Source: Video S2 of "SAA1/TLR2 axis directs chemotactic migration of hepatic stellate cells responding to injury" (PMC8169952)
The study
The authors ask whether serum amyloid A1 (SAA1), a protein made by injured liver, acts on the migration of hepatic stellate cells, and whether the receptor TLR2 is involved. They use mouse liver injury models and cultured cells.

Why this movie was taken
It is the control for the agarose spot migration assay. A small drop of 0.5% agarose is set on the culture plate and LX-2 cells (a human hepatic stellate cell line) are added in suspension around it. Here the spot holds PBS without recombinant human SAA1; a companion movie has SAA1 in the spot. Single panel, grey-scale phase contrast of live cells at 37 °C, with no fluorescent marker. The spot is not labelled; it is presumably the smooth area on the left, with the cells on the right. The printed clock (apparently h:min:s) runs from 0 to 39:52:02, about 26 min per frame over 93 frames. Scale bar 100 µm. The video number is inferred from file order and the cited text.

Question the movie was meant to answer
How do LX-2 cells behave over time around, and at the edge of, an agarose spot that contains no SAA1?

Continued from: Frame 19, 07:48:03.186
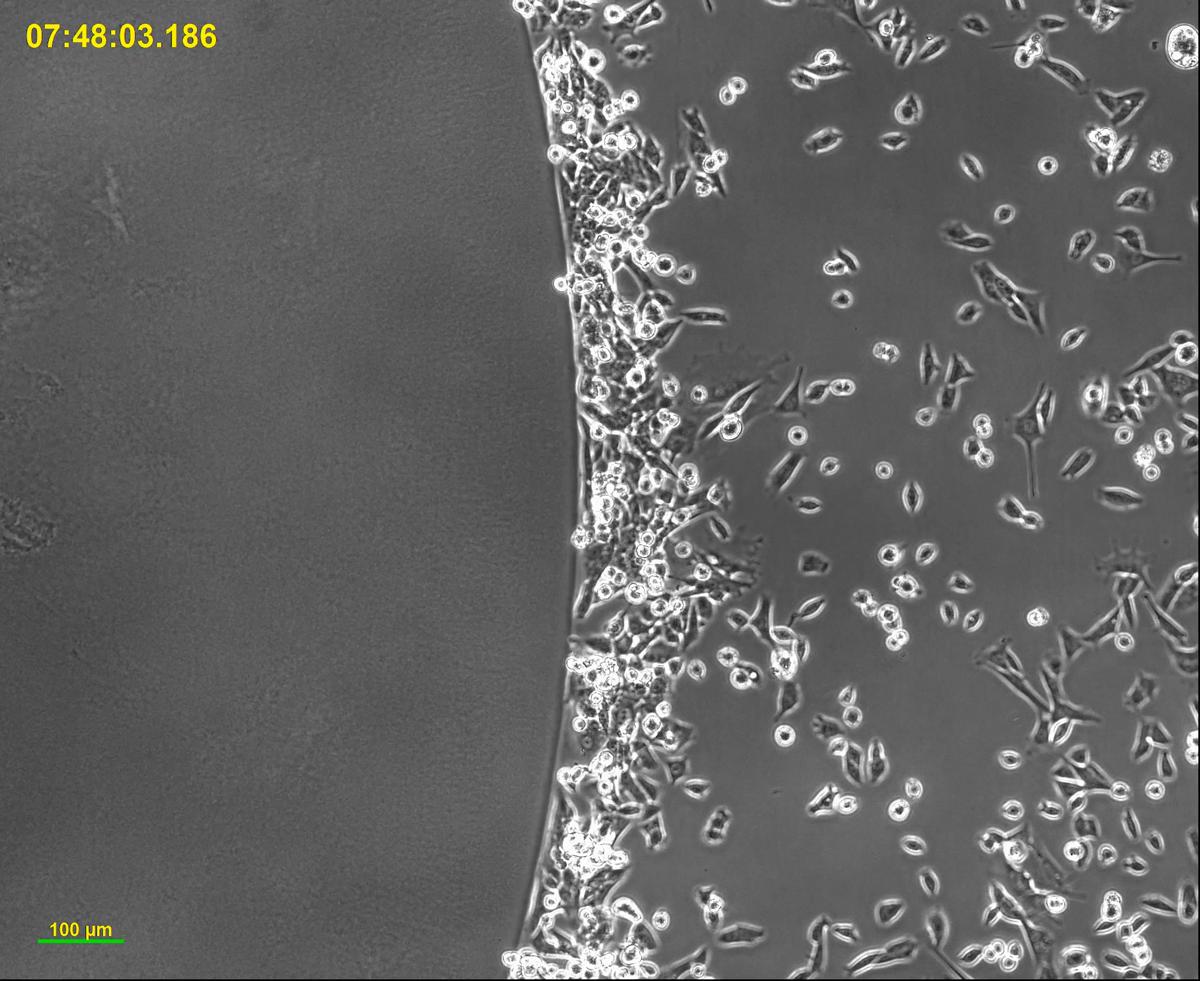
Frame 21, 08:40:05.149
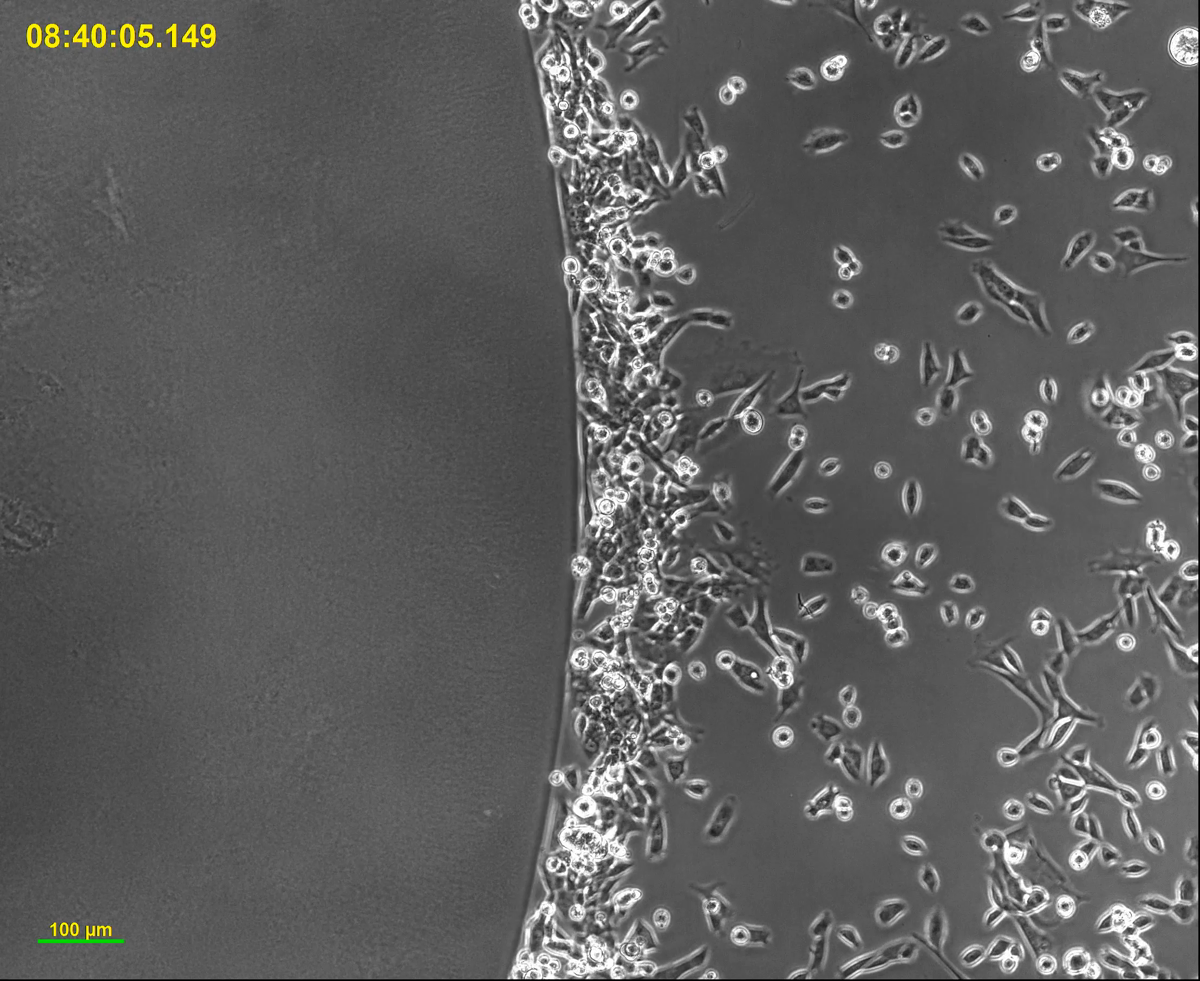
The LX-2 cells keep trading rounded shapes for adhesive, tension-bearing ones, and several are now probably dividing in the open area. More of the band is dark and angular, and its bright piles have thinned, probably by cells settling into gaps, with some loss of loose cells. A tapered cell at the upper margin has become a long, bent process reaching onto open plastic. Just outside the band, a cell paired with a neighbour near the upper lamella has flattened into a broad spindle with little travel.

The reverse also happens. The flat cell with the thin tail had pulled its body into a bright sphere by 08:14, with the tail still attached. By 08:40 two equal round bodies sat there, while the neighbouring spindle lay clearly apart. Adhesive retraction fibres commonly remain during mitotic rounding in other cells, so division is the best reading. The lemon-shaped cell that had rounded by 07:22 was likewise a close pair at 08:14, and a single round cell nearer the band became a stacked pair by the same reading. One sphere turning into two in place, three times in under an hour, makes chance neighbours unlikely, though no chromosomes are labelled.

No cell is visible inside the spot.

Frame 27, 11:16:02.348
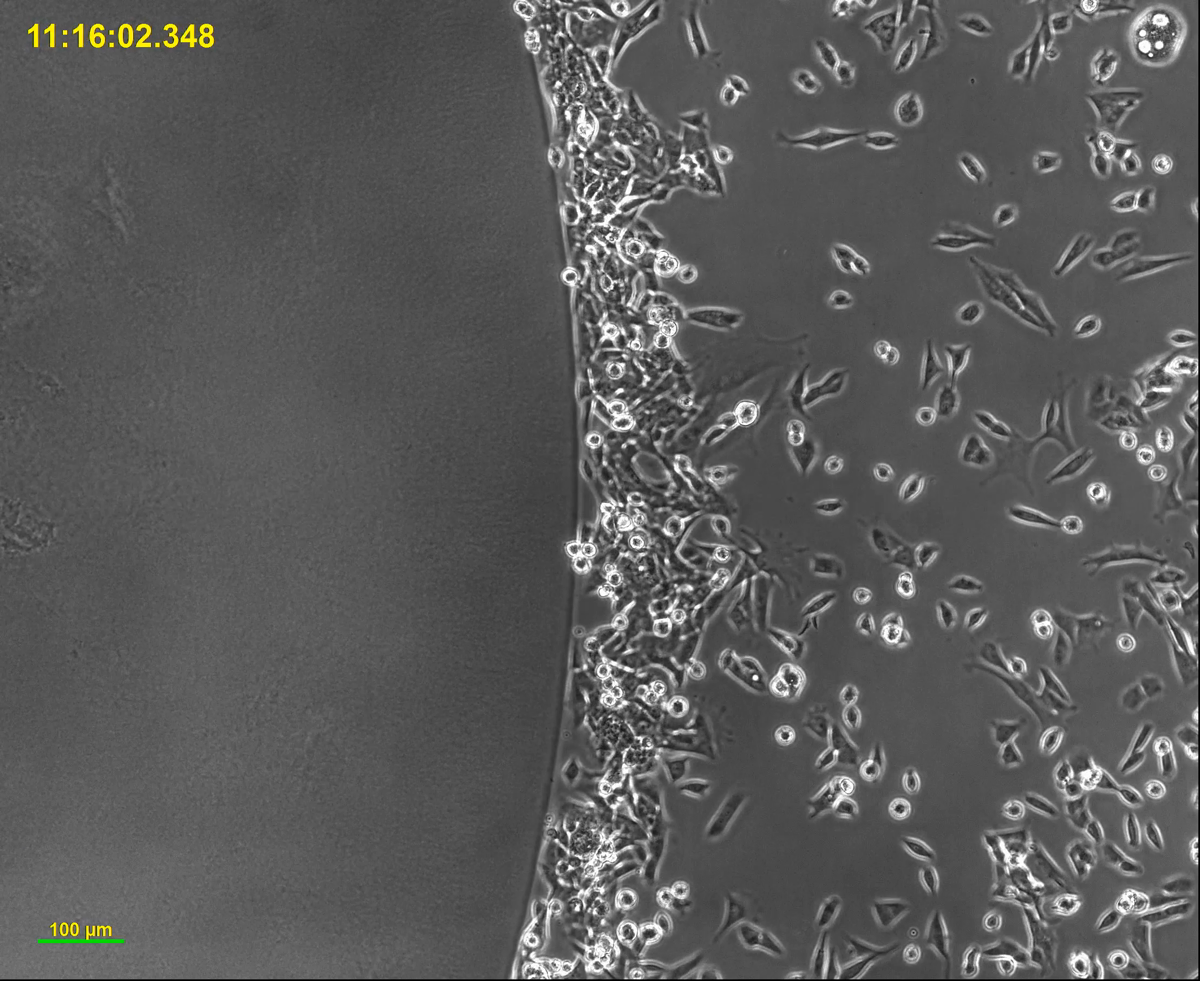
The LX-2 band is consolidating into a flatter, continuous mesh of dark cells, probably as integrin adhesion wins over cortical tension. At its upper margin, tapered cells and those just beyond have joined into one patch. The bright pile low in the band has largely given way to granular, flattened cells.

In the open area, rounding, division and respreading follow one another. The tailed cell's two round bodies stayed together at 09:06, then by 09:32 had flattened into joined, branched profiles, as daughters regaining integrin grip would. Nearby, an elongated cell rounded by 09:06 and was a close pair at 09:58, another probable division. By contrast, a round cell nearer the lower lamella simply opened into a broad flat cell between 09:06 and 09:32. Beyond the upper margin, a small free cell rounded briefly around 10:24 and then drew out into a rod.

Far from the spot, a refractile, vacuolated sphere kept a diameter near 45 µm until 10:24, then broadened to almost 70 µm by 11:16 as its bright halo dimmed. Late attachment and flattening of a very large cell would explain this better than swelling, though an aggregate is still possible.

Round cells perch on the rim unspread; none has visibly entered the spot.

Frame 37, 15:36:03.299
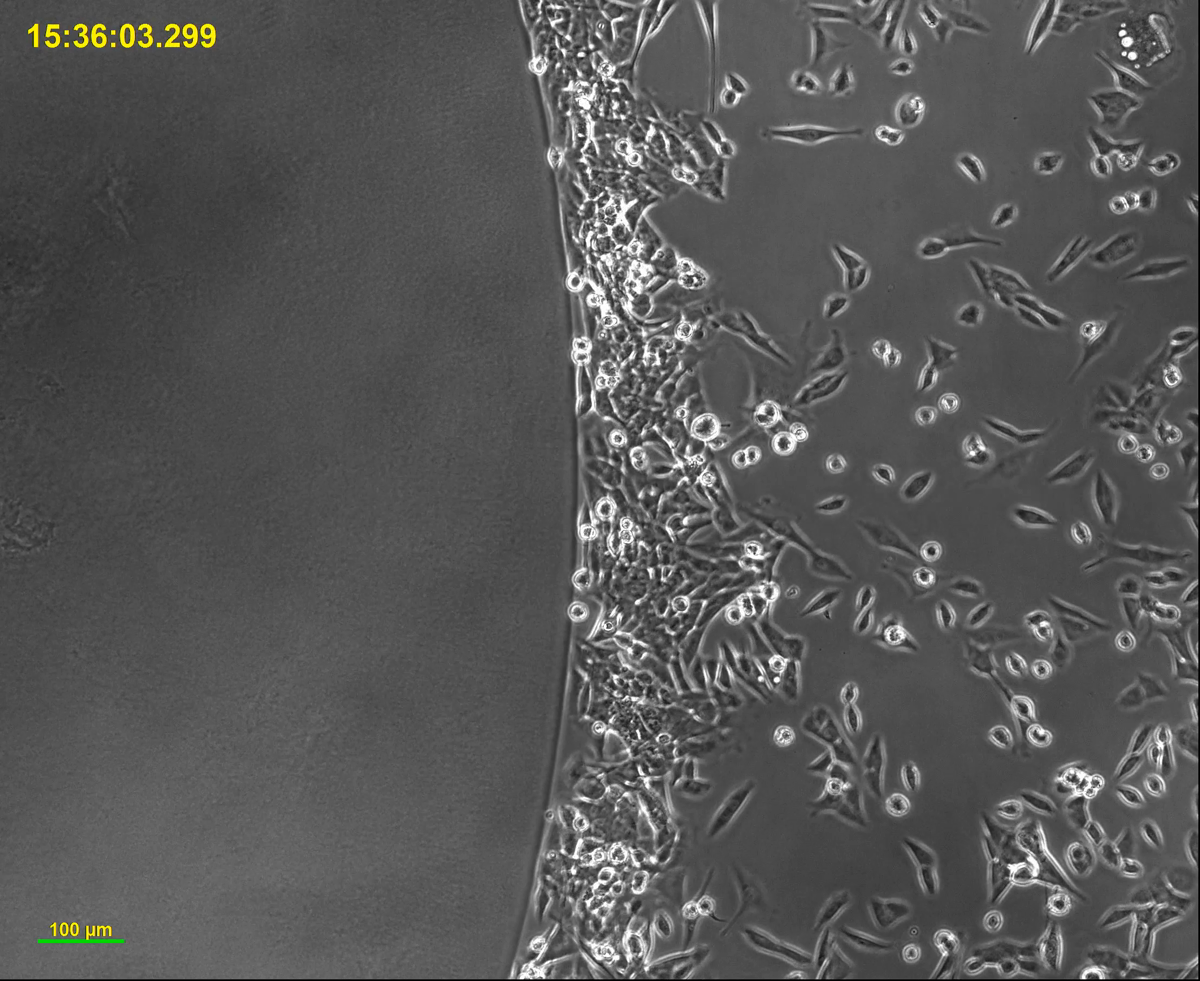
The LX-2 band is changing from a packed sheet into a sheet with outward lobes, probably as crowded cells spread, align and stick to neighbours. In its middle-to-lower part, more cells are slender and lie side by side, pointing away from the spot. The small group just outside merged with this margin between about 12:08 and 15:36, and a row of parallel spindles now fills the gap. The angular cell beyond the ragged lamella barely moved until 12:34, then stretched into a long spindle reaching back to the band. Growth here therefore includes recruiting outliers, not just cells leaving.

Beyond the upper margin, the free rod has lengthened into a thin strand whose tip reaches the neighbouring patch. Several bright round cells appeared beside the upper fan late in the interval; mitosis or drift could explain them.

The far giant cell keeps flattening. Its granular centre has lost its halo, the vacuoles have moved to the edges of that centre, and a thin skirt now spreads around it. This favours active lamellar spreading by a living, exceptionally large cell over collapse or death. Round cells still sit on the rim, and none has visibly entered the spot.

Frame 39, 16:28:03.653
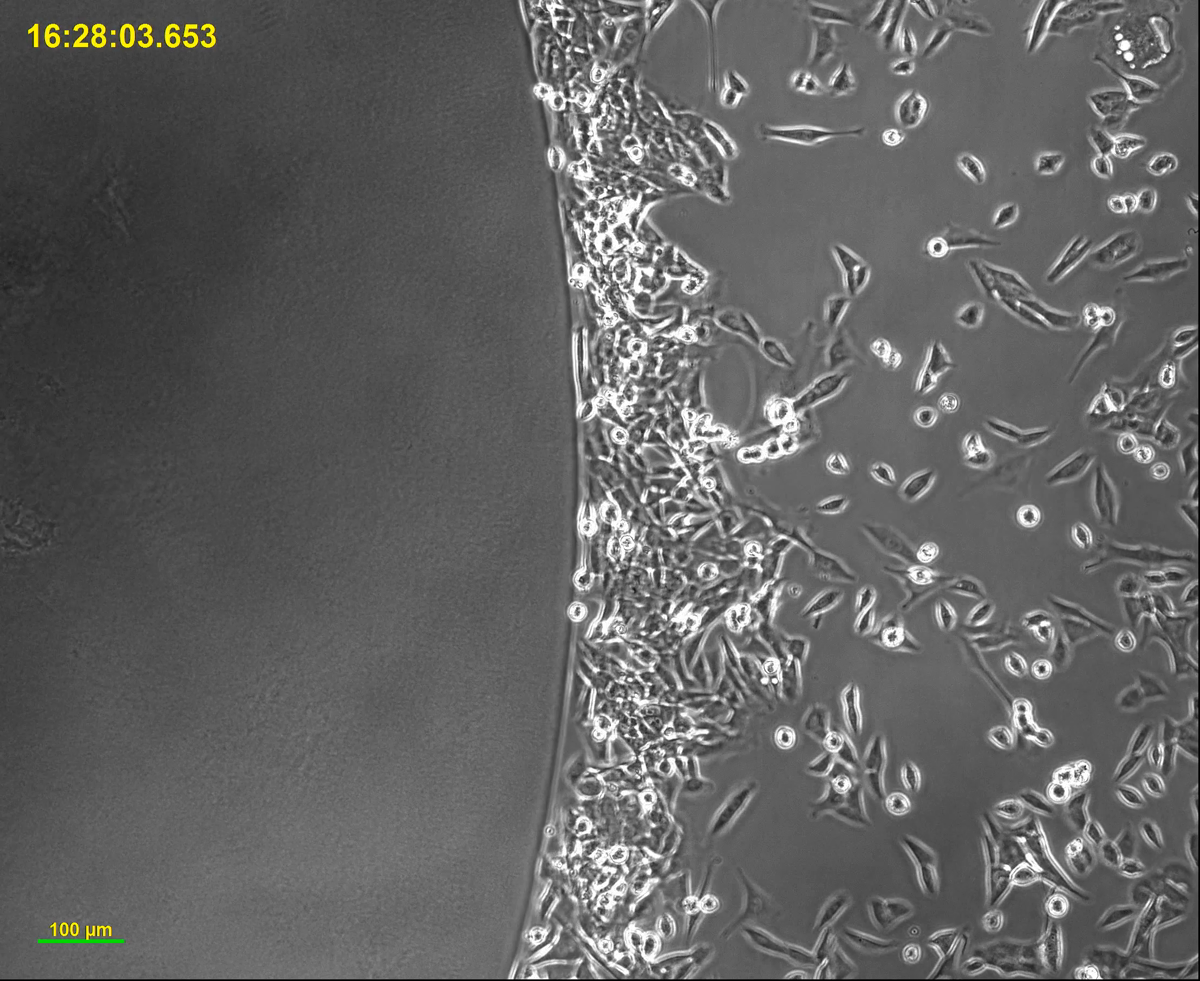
The LX-2 cells are mainly exchanging shape and contacts now, with little net travel. Near the upper fan, separate round cells drew together into a tight string by 16:02 and stayed that way; cell–cell adhesion could hold them, though daughters staying together would look similar. A smaller stack farther out formed at 16:02 but one of its cells was already flattening by 16:28. Beside the fan, a large sphere at the band margin gave way over the first step to several smaller, irregular profiles, perhaps by division or renewed spreading.

In the open area, a lemon-shaped cell and an oval cell with a thin tail each became a bright sphere between 16:02 and 16:28; the tail stayed in contact, and may be a flat neighbour. Mitotic rounding is plausible. Another cell went from one round body to an apparent pair, so division is likelier there but unproven.

Along the middle of the gel edge, slim cells now lie parallel to the rim beside the remaining round ones, so the barrier may be guiding those that spread. They follow the edge rather than cross it: none is visible inside the spot.

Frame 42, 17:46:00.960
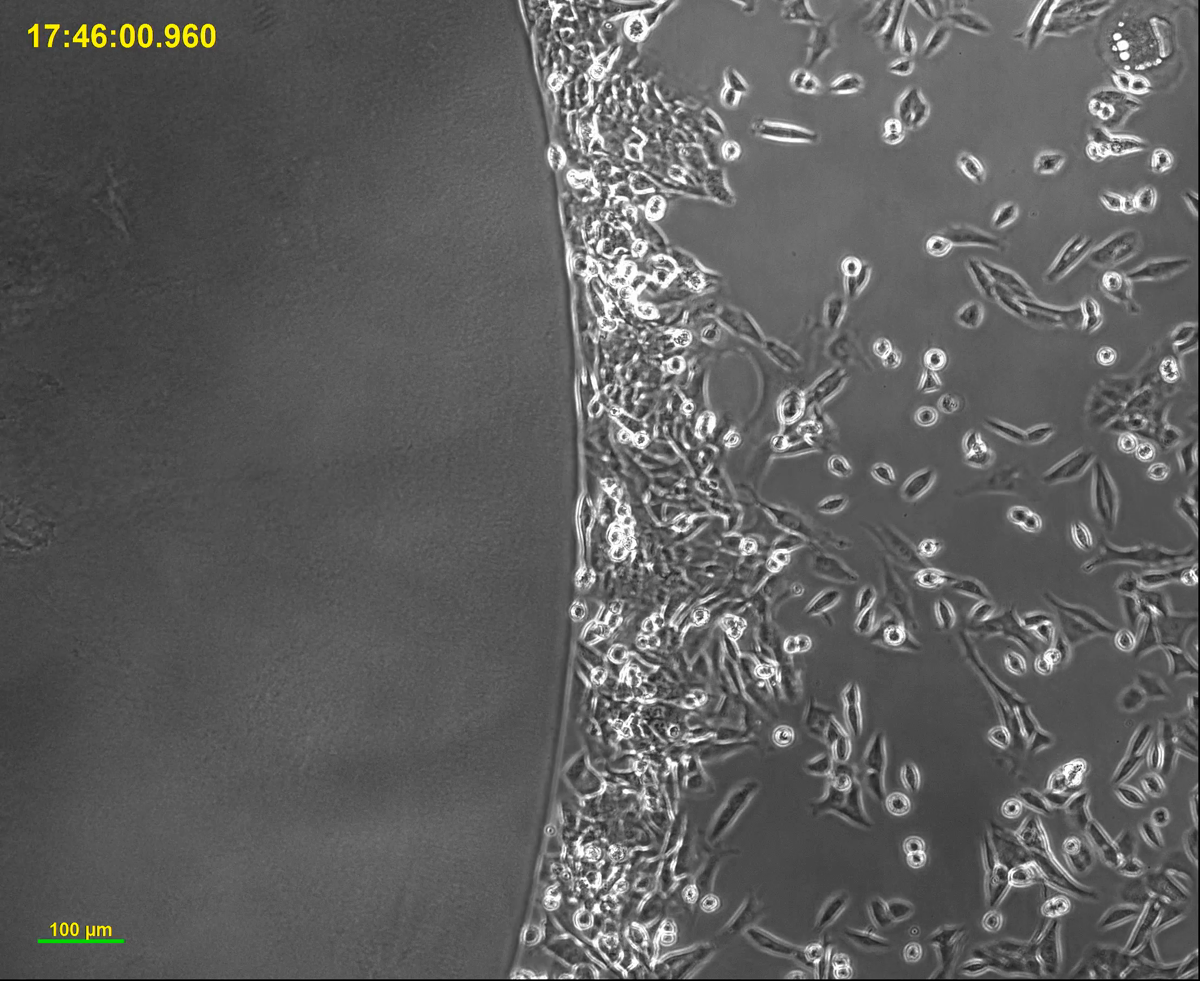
LX-2 cells continue to divide, so proliferation is probably adding cells to spreading and crowding. In the open area, an isolated round cell held its place until 16:54, then became a close pair by 17:20 that persists. At the band's outer margin, another cell showed as a single sphere at 16:54 and a pair at 17:20. One sphere becoming two in place makes mitosis and cytokinesis the best reading, though no chromosomes are labelled. The oval, tailed cell is less clear: it was lobed at 16:54 but a single oval outline again by 17:46.

The tight string near the fan and the smaller outlying group have largely flattened, the latter into long, branching cells from 16:54, so their clustering was temporary. Renewed integrin adhesion, perhaps after division, would explain that.

Other cells retract: the upper strand disappeared by 17:20, and a long spindle shortened from about 120 to 75 µm by 17:46, probably after one end detached. Slim cells still follow the rim; none is visible inside the spot.

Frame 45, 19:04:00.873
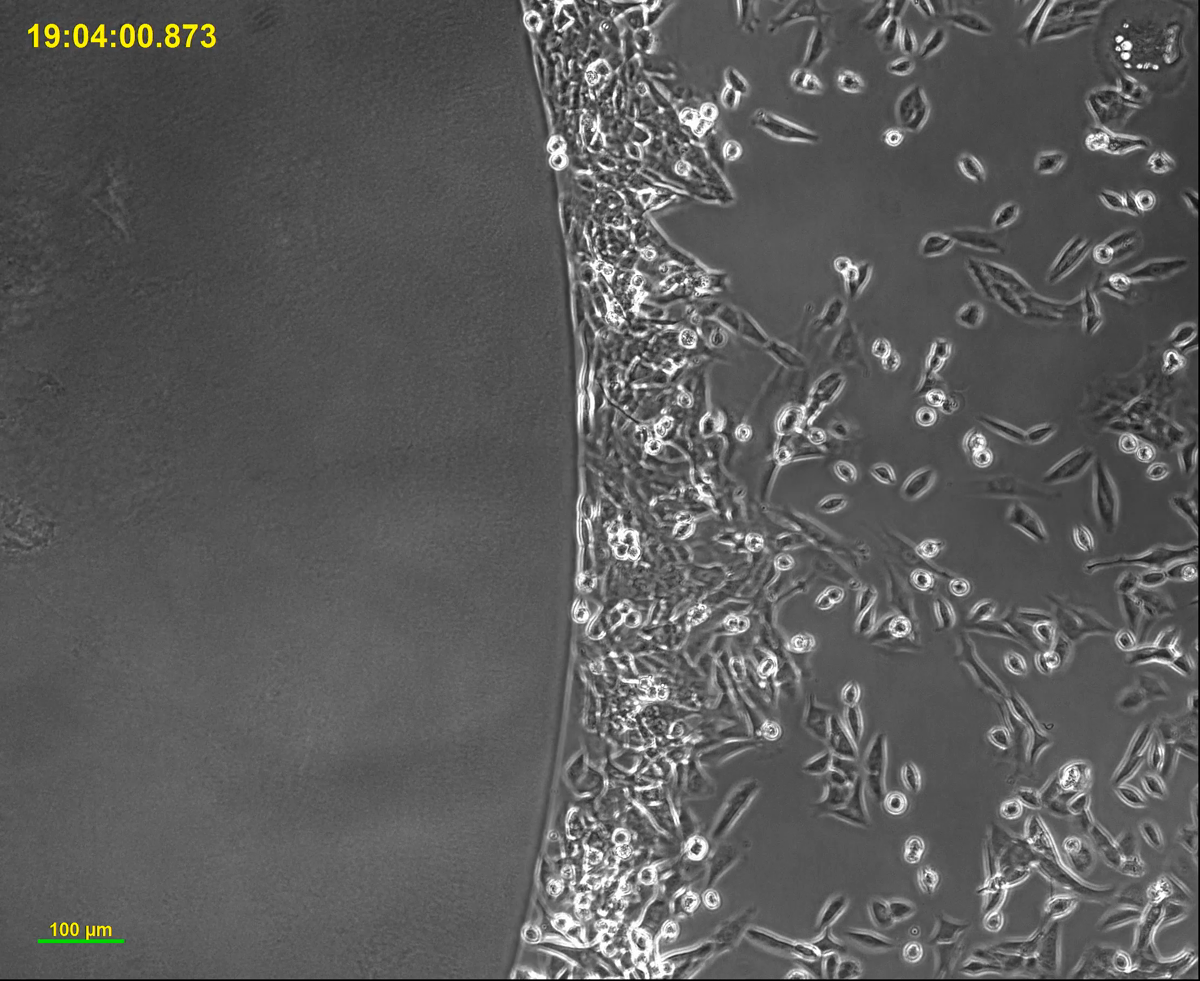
The LX-2 cells are mostly going through brief rounding and respreading, which fits a dividing population better than a migrating one. In the open area, one sphere became a stacked pair by 18:12, and by 19:04 the pair had stretched into an elongated, darker profile. The round body on a spindle's end became two by 18:37, and an older touching pair below has moved slightly apart. On the upper fan, a sphere appeared by 18:37 and a small cluster stood there by 19:04. Cortical tension rounds a mitotic cell, then daughters regain integrin grip; without labelled chromosomes this remains inference.

The pair that had formed by 17:20 flattened by 18:12 into what looks like one broad spindle. A faint boundary still crosses its middle, so it is probably two daughters lying end to end, although a single lobed cell cannot yet be ruled out.

The band's middle has lost more bright piles, probably by settling. Slim cells still line the rim, and none is visible inside the spot.

